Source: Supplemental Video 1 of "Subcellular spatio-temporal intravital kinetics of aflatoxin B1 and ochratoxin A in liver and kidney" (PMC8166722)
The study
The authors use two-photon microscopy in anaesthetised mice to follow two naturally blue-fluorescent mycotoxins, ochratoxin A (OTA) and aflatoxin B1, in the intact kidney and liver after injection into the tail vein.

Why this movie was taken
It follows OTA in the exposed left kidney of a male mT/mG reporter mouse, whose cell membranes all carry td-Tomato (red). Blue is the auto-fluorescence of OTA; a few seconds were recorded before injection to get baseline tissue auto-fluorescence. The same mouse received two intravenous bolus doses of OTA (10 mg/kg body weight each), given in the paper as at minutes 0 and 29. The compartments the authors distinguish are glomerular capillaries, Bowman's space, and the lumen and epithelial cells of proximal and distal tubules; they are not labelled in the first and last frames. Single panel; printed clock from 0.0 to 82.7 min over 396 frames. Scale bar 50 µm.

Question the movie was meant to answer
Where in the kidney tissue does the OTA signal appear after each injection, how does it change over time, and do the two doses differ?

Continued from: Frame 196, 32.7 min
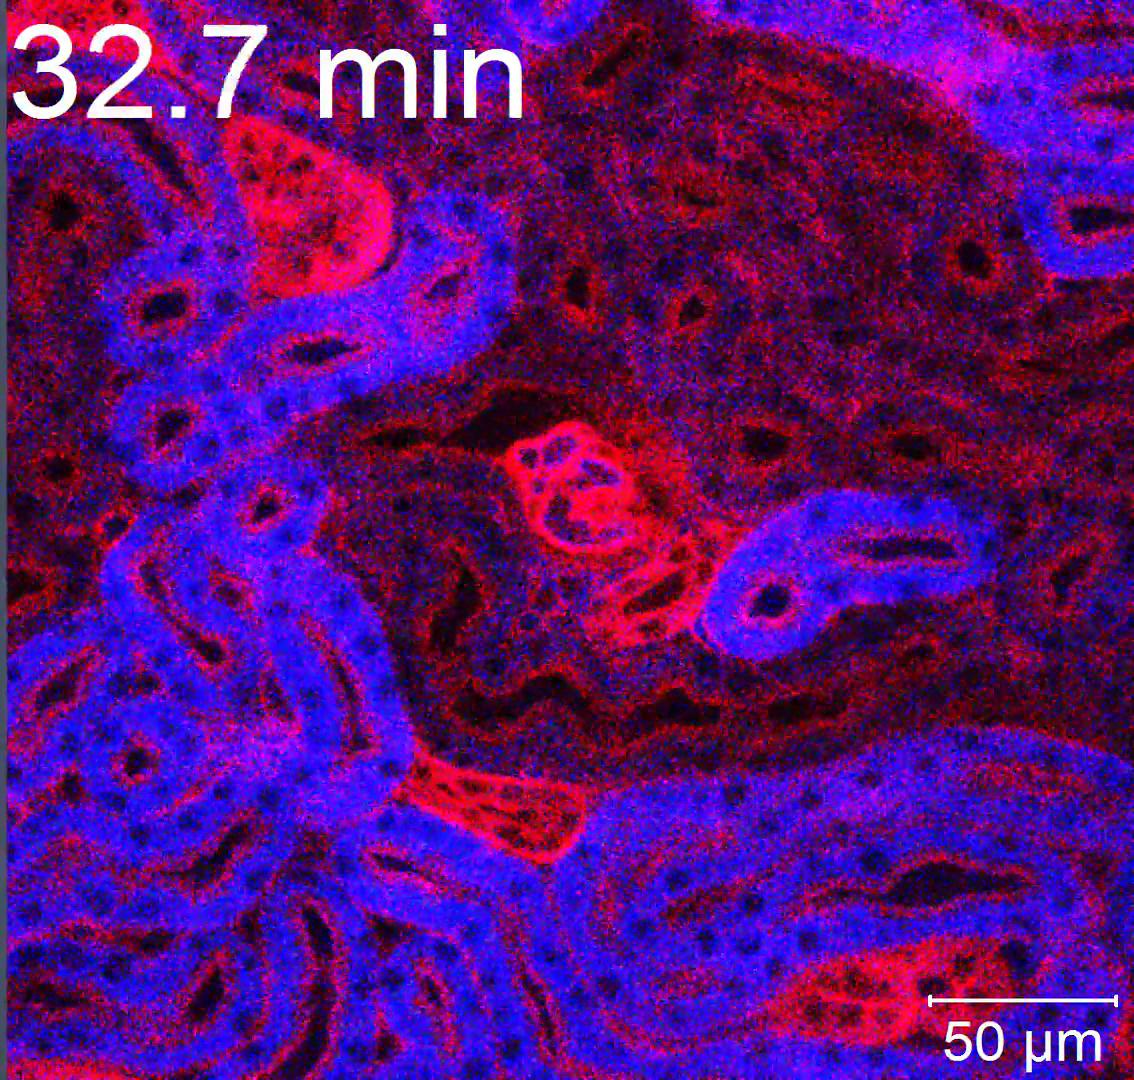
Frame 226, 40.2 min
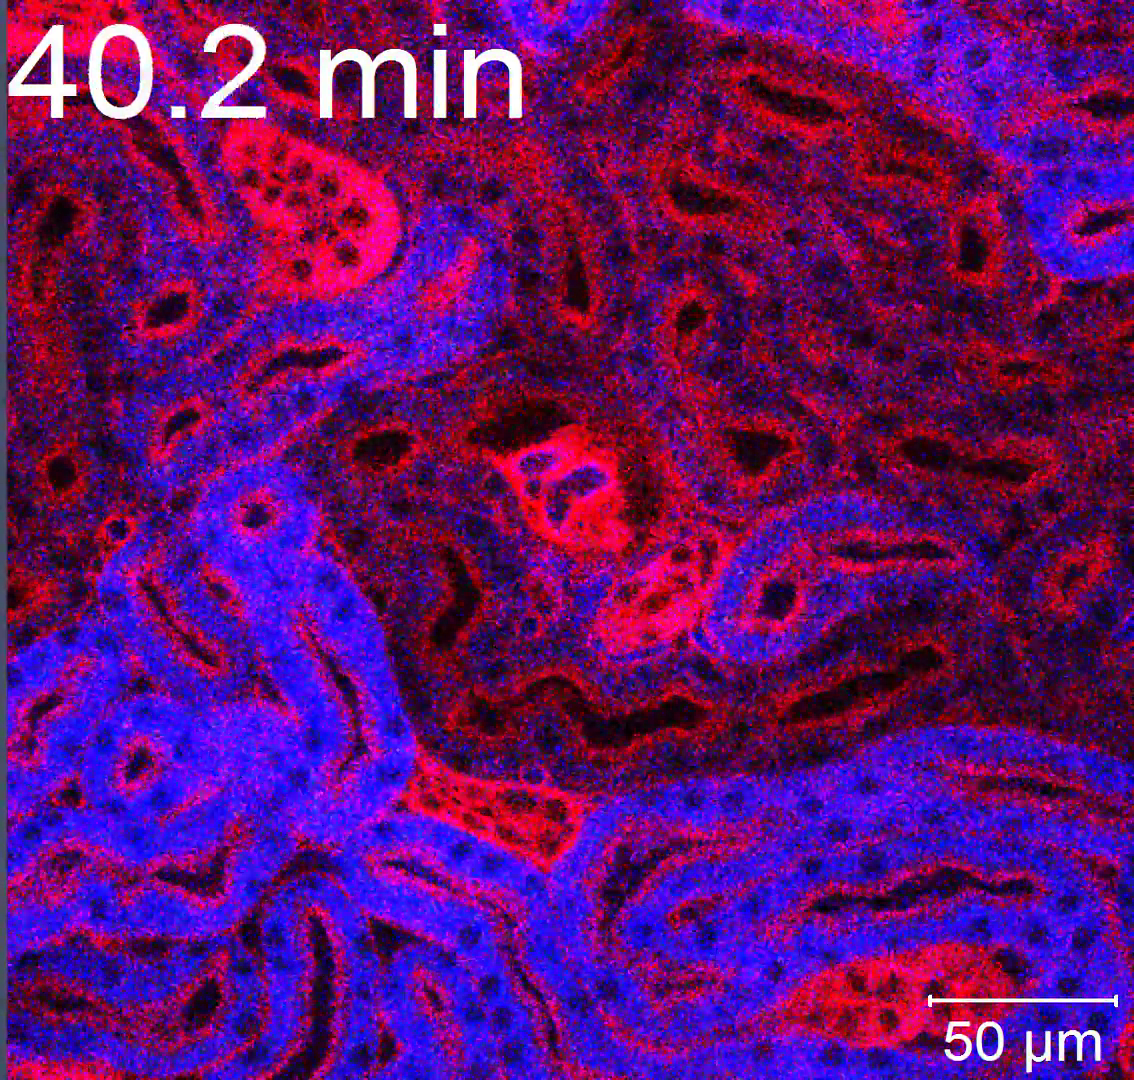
The tubules have crossed from net loading to net loss of OTA, but not together. From about 33.2 min, the tubule beside the glomerulus and the coils around the td-Tomato-rich segment beyond Bowman's space dim steadily. The coils below, and the long tubule below the winding segment, rise or hold until about 36 to 37 min and have since lost only a little. The early losers are those that faded first after dose one, which points to stable segment differences in efflux, binding or supply. Dimming starts well before a small depth shift near 40 min opens new slit lumens, so that shift cannot explain it.

The second load also lasts longer: ten minutes after the pulse the slow group remains strong, whereas eight minutes after the first it was already fading. The same cells were imaged at the same rate both times, so photobleaching was not the main cause of the quick loss after dose one. A larger free plasma pool feeding OATs, or saturated efflux, could explain the slower loss now. OTA still marks the glomerular capillary loops, so supply continues. Lumens stay dark, leaving the exit route unresolved.

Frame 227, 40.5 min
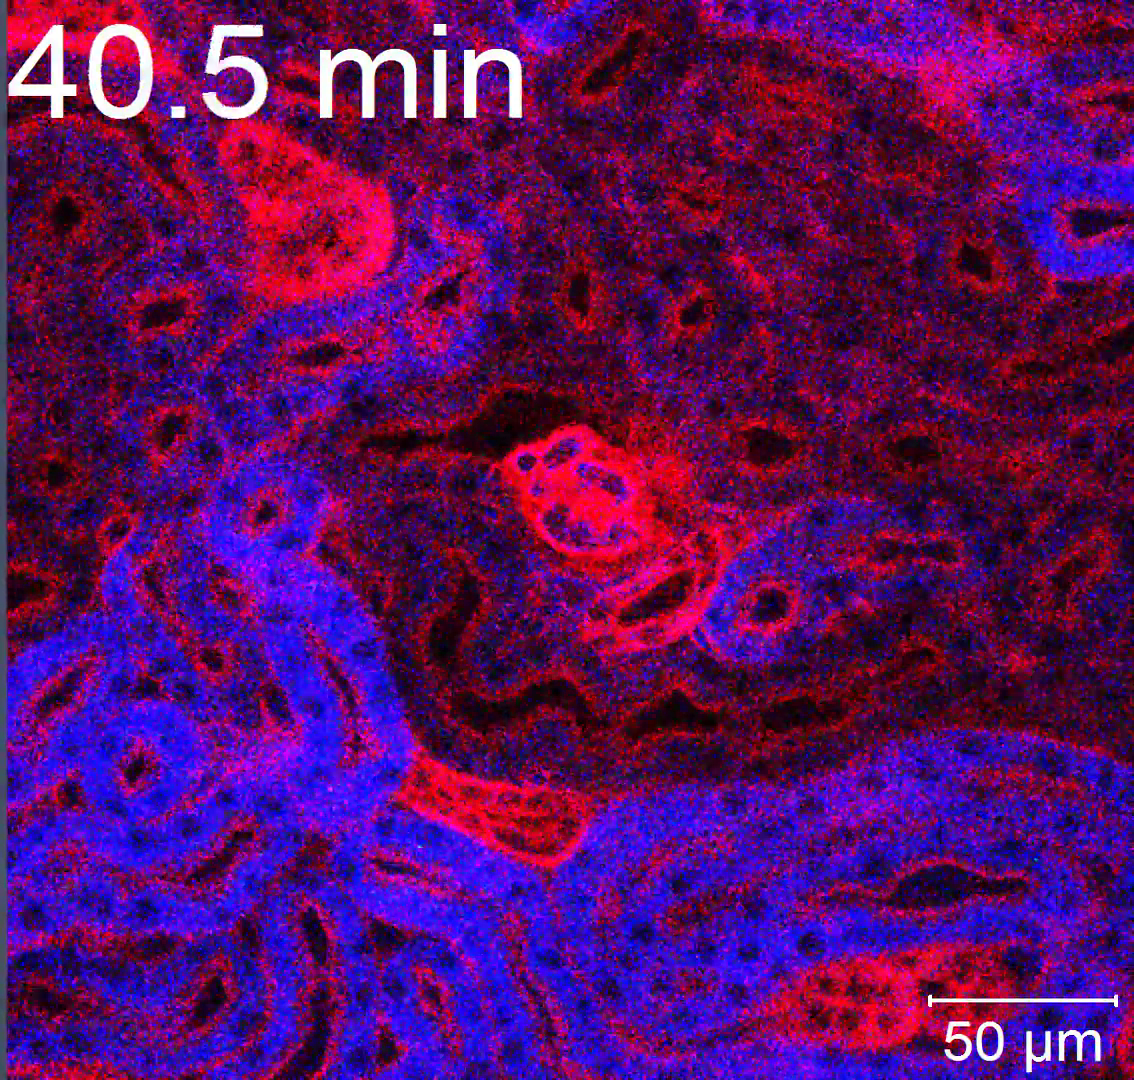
The tubules show no clear change in OTA handling over these seconds; the tissue has again shifted in depth. Apical slits, nuclei and the glomerular loops all change together across the field, so the slight dimming of some accumulators cannot be read as a burst of efflux, nor the reshaped winding lumen as a flow response.

The new section adds some anatomy. Bowman's space now appears to run into a narrow dark channel beside the tuft, where a separate lumen lay before. This may be the urinary pole, where filtrate enters the proximal tubule. The channel's surrounding epithelium is poor in OTA, which would fit weak accumulation in early S1. The td-Tomato-rich segment against the tuft again shows an open lumen, and its position fits a distal segment returning to its own glomerulus.

At this depth too, the slow group remains loaded and OTA marks the capillary loops, while Bowman's space and lumens stay dark.

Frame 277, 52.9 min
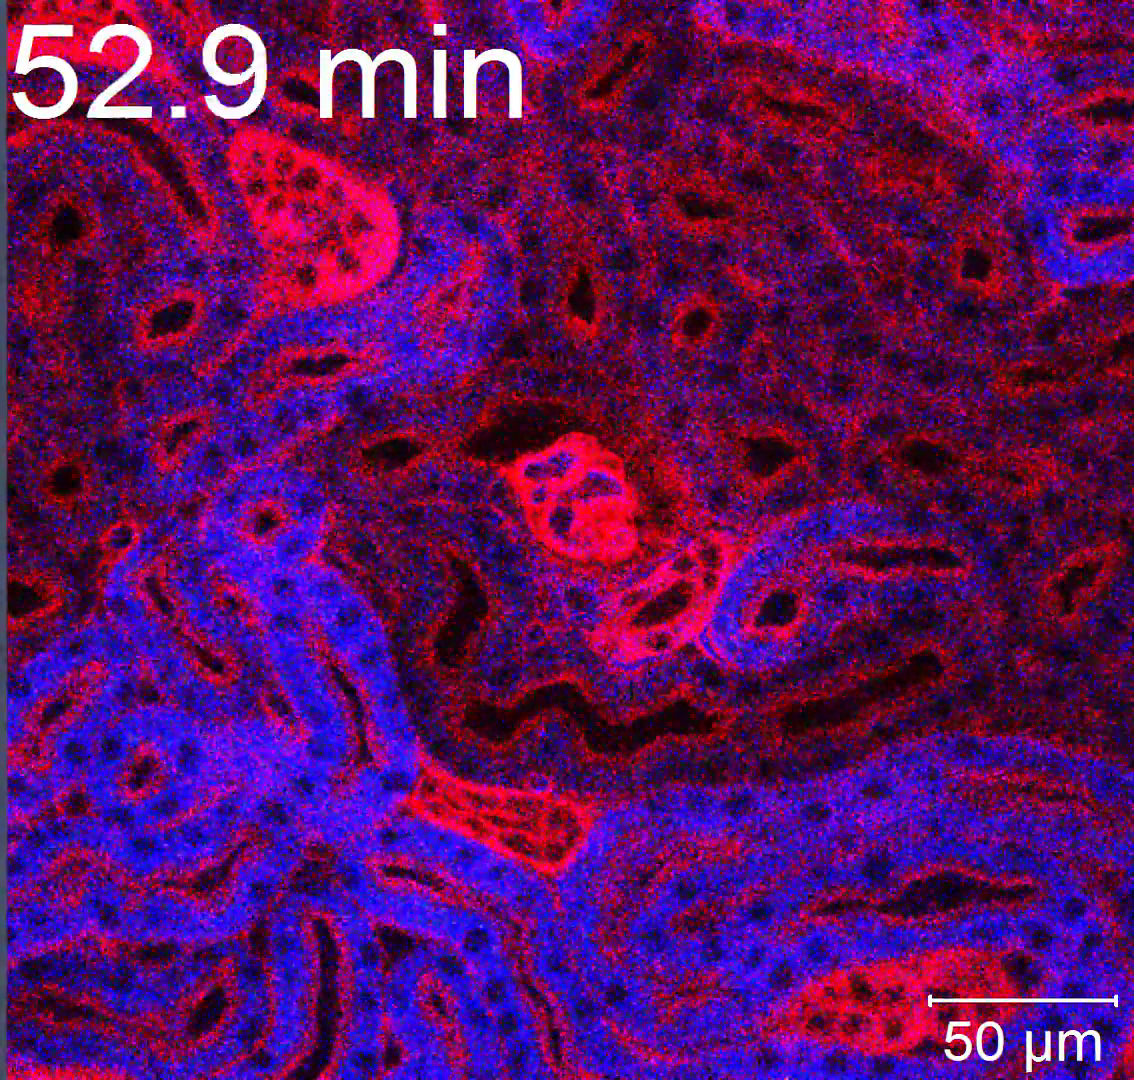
The slow accumulators are unloading OTA far more gradually than after the first dose. Between 40.5 and 52.9 min, the lower coils and the long tubule below the winding segment dim gently, with no sudden step, and still stand well above their neighbours. At 52.9 min, about 23 minutes after the second pulse, they remain clearly loaded, whereas at a similar delay after the first they were almost at background. Prolonged uptake from a larger free plasma pool, saturated efflux or impaired export could explain this. OTA persists in the glomerular capillary loops, so supply continues.

The tubule beside the glomerulus keeps only a modest load, strongest toward its outer edge; basal cytoplasm and an adjoining capillary are hard to separate here. Lumens stay dark, and epithelial walls and nuclei look intact.

The winding lumen becomes continuous by 42.5 min and then stays stable, probably another depth shift. The narrow channel again looks separate from Bowman's space, so my urinary-pole identification remains unconfirmed.

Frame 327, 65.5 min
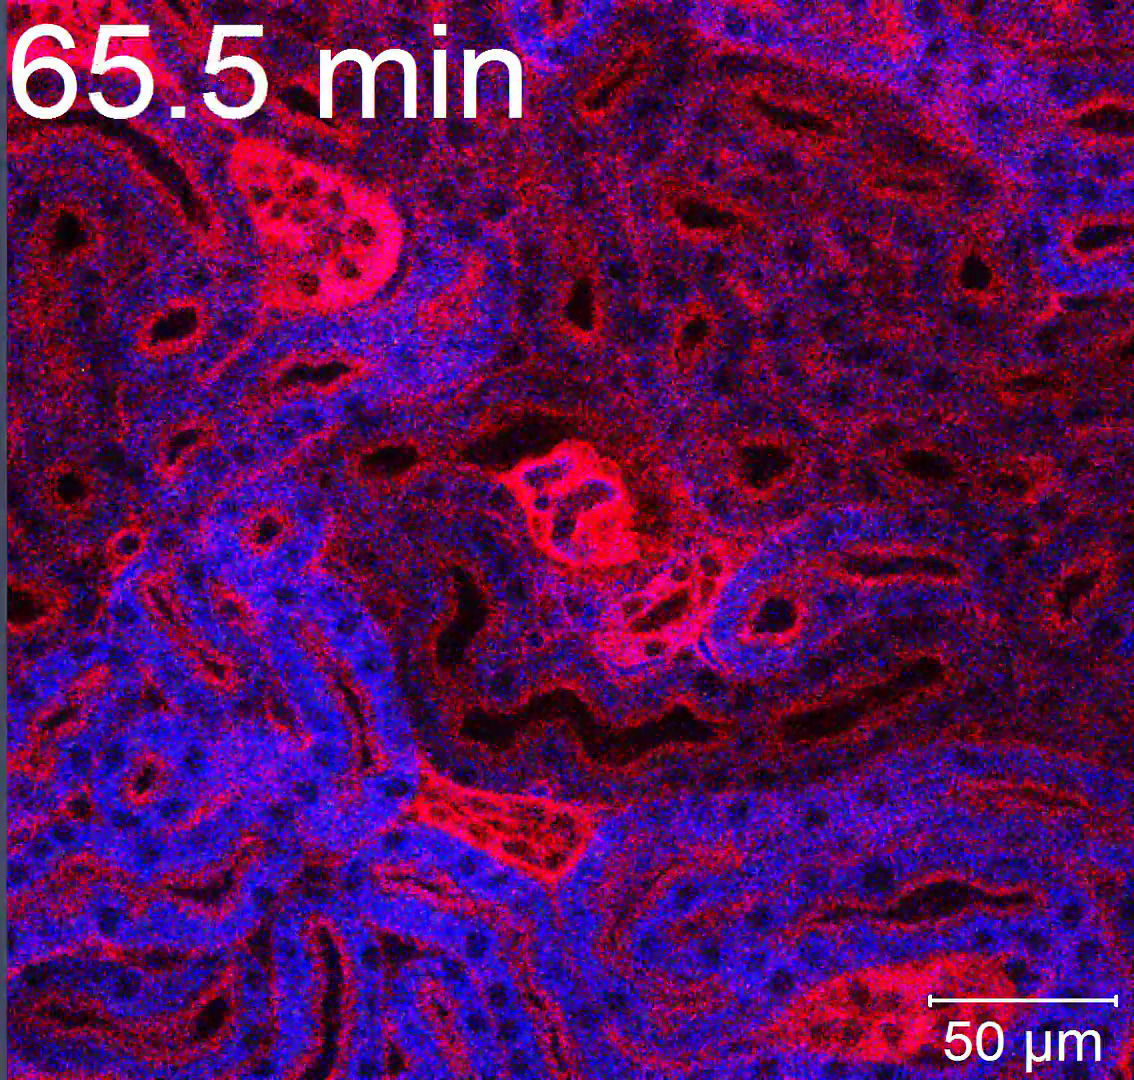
The slow accumulators keep unloading OTA, but so gradually that a substantial load remains 35 minutes after the second pulse. Between 52.9 and 65.5 min, the lower coils and the long tubule below the winding segment dim gently, without a sudden step. The coils bordering the td-Tomato-rich segment now stand out most, while the tubule beside the glomerulus keeps only its modest residue.

A higher peak alone would not explain this persistence: if efflux removed a fixed fraction per minute, a larger load should still disappear at the same fractional rate. Continued uptake, saturated efflux or impaired export therefore remains more likely. OTA still marks the glomerular capillary loops and small profiles around the distal segment, probably peritubular capillaries, so basolateral supply persists.

Bowman's space and lumens stay dark, and nuclei remain poorer in OTA than cytoplasm. The tubule walls look intact, so slower clearance comes without visible structural injury, although transporter function could still be impaired.

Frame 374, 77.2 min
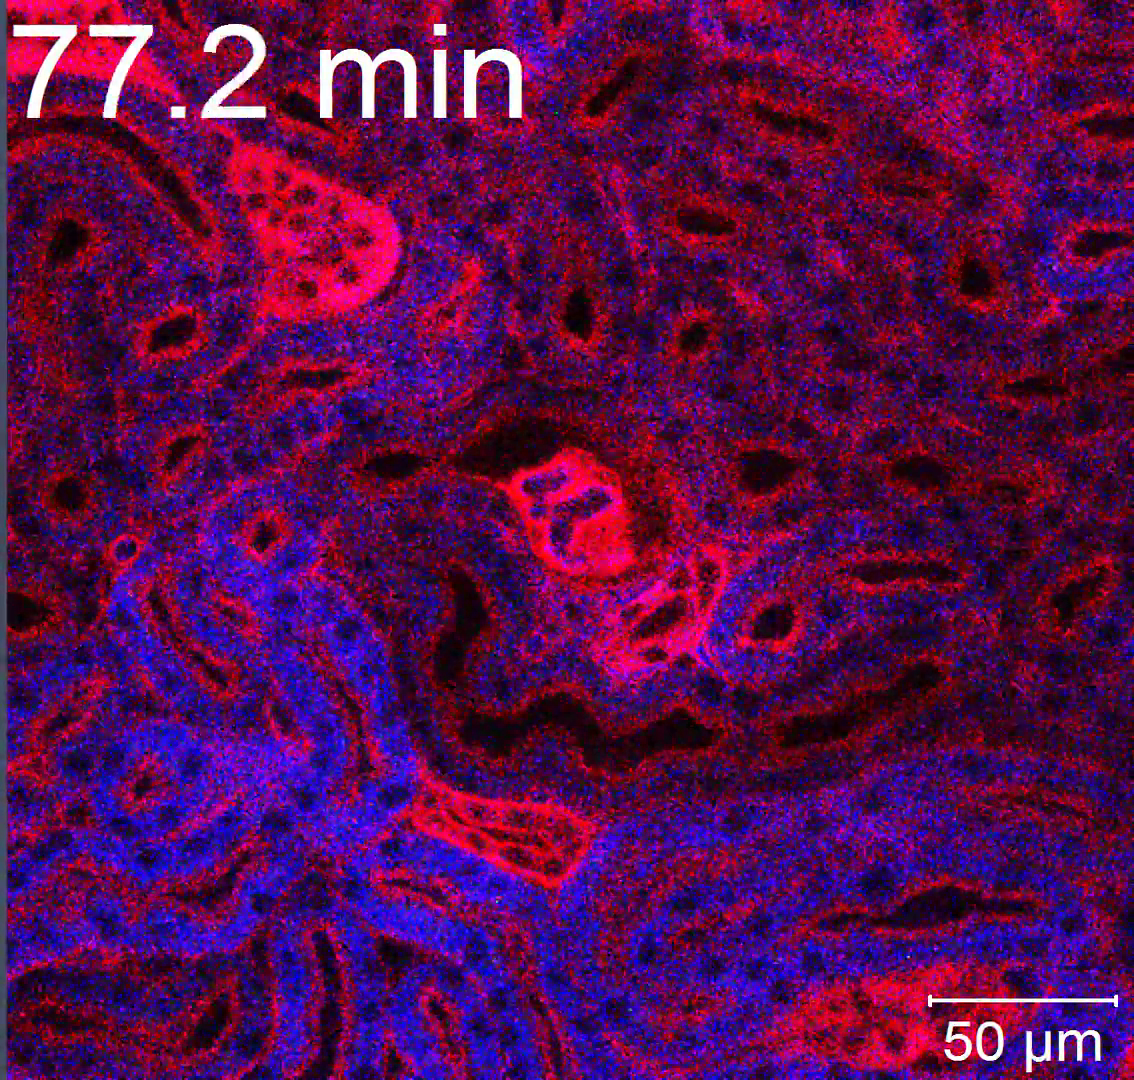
The slow accumulators are still releasing OTA, but 47 minutes after the second pulse they keep a load well above their neighbours, so this dose remains in the epithelium far longer than the first. From 65.5 to 75.2 min, the lower coils and the long tubule below the winding segment dim only slightly. The loss then begins to quicken by 77.2 min, clearest in the tubules beside the td-Tomato-rich segment beyond Bowman's space. Lumens, walls and glomerular loops hardly change over this stretch, so a depth shift is an unlikely cause, and weak tubules and plasma hold their level.

Plasma still supplies the cells: OTA marks the glomerular capillary loops and a small ringed profile beside the coils, probably a peritubular capillary. Within the loops it lies toward the margins around darker cores, perhaps plasma surrounding red cells that exclude toxin. Sustained basolateral supply could offset much of the efflux, although impaired export or stronger intracellular binding would look similar.

Bowman's space and lumens remain dark, and the tubule walls look intact.

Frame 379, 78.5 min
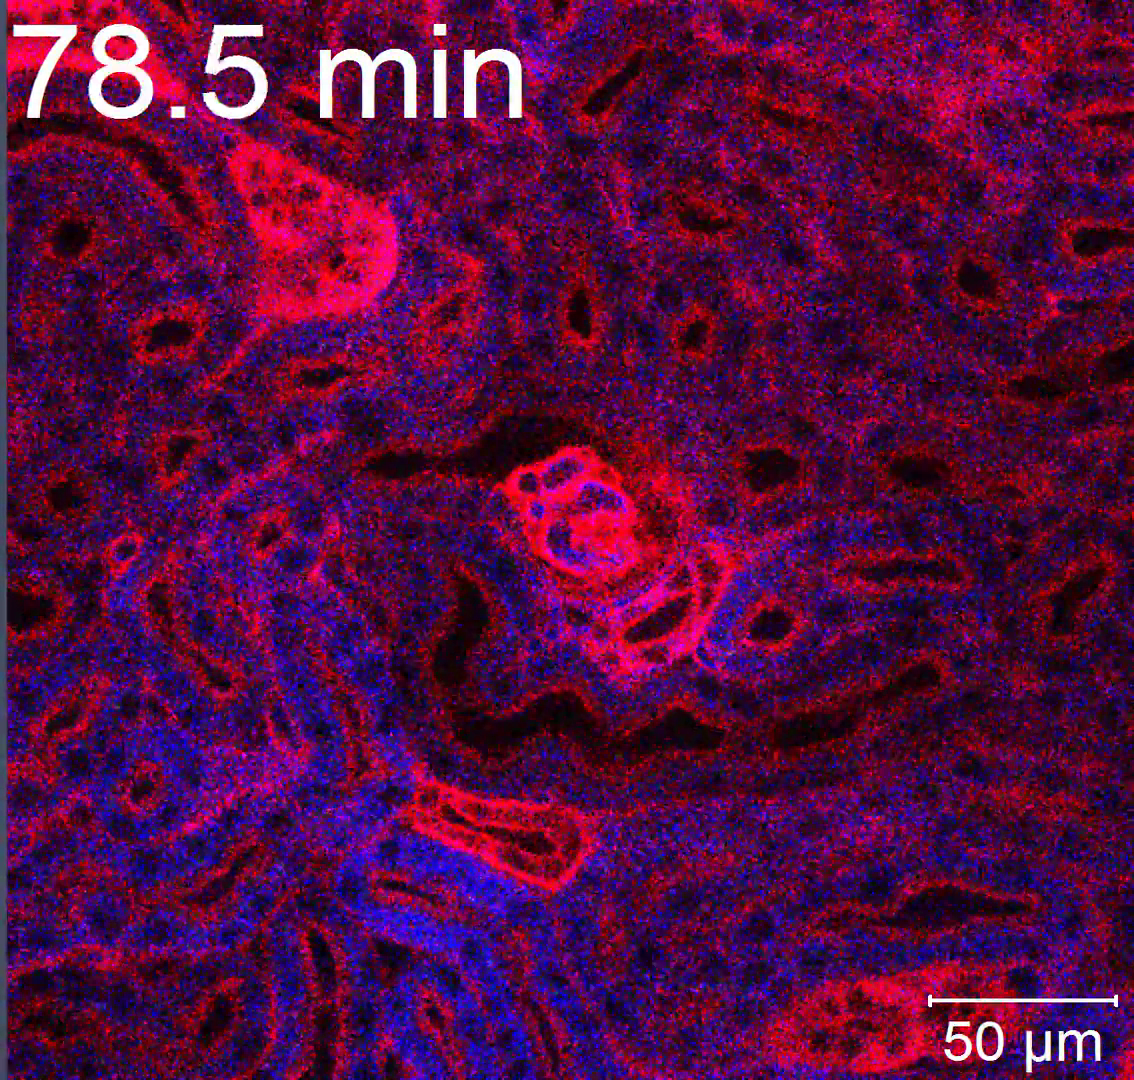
The slow accumulators now lose OTA abruptly: the lower coils fall further in about 1.3 minutes than they had over the ten minutes before 75 min. The loss is progressive and selective. The coils to one side of the td-Tomato-rich segment and the long tubule below the winding segment lose about half of their remaining signal above baseline, while the tubule directly against that segment's lower side keeps most of its load. Over the same interval glomerular capillary OTA stays level and weak tubules barely change, and td-Tomato stays strong, so general dimming cannot explain it.

Interrupted uptake alone should give a washout over several minutes, as after the first dose. Faster emptying suggests a sudden rise in efflux or leak, perhaps from altered cell energy or perfusion, but nothing here tests that. A shift in cell pH is another possibility, because OTA's phenol ionises near neutral pH [PMC9525345], which could change its brightness without changing the amount. Reshaped glomerular loops and the td-Tomato-rich segment's wider lumen show some depth change, but larger shifts earlier altered the loaded cells far less. OTA persists in the capillary loops, and lumens stay dark, so the exit route remains unknown.

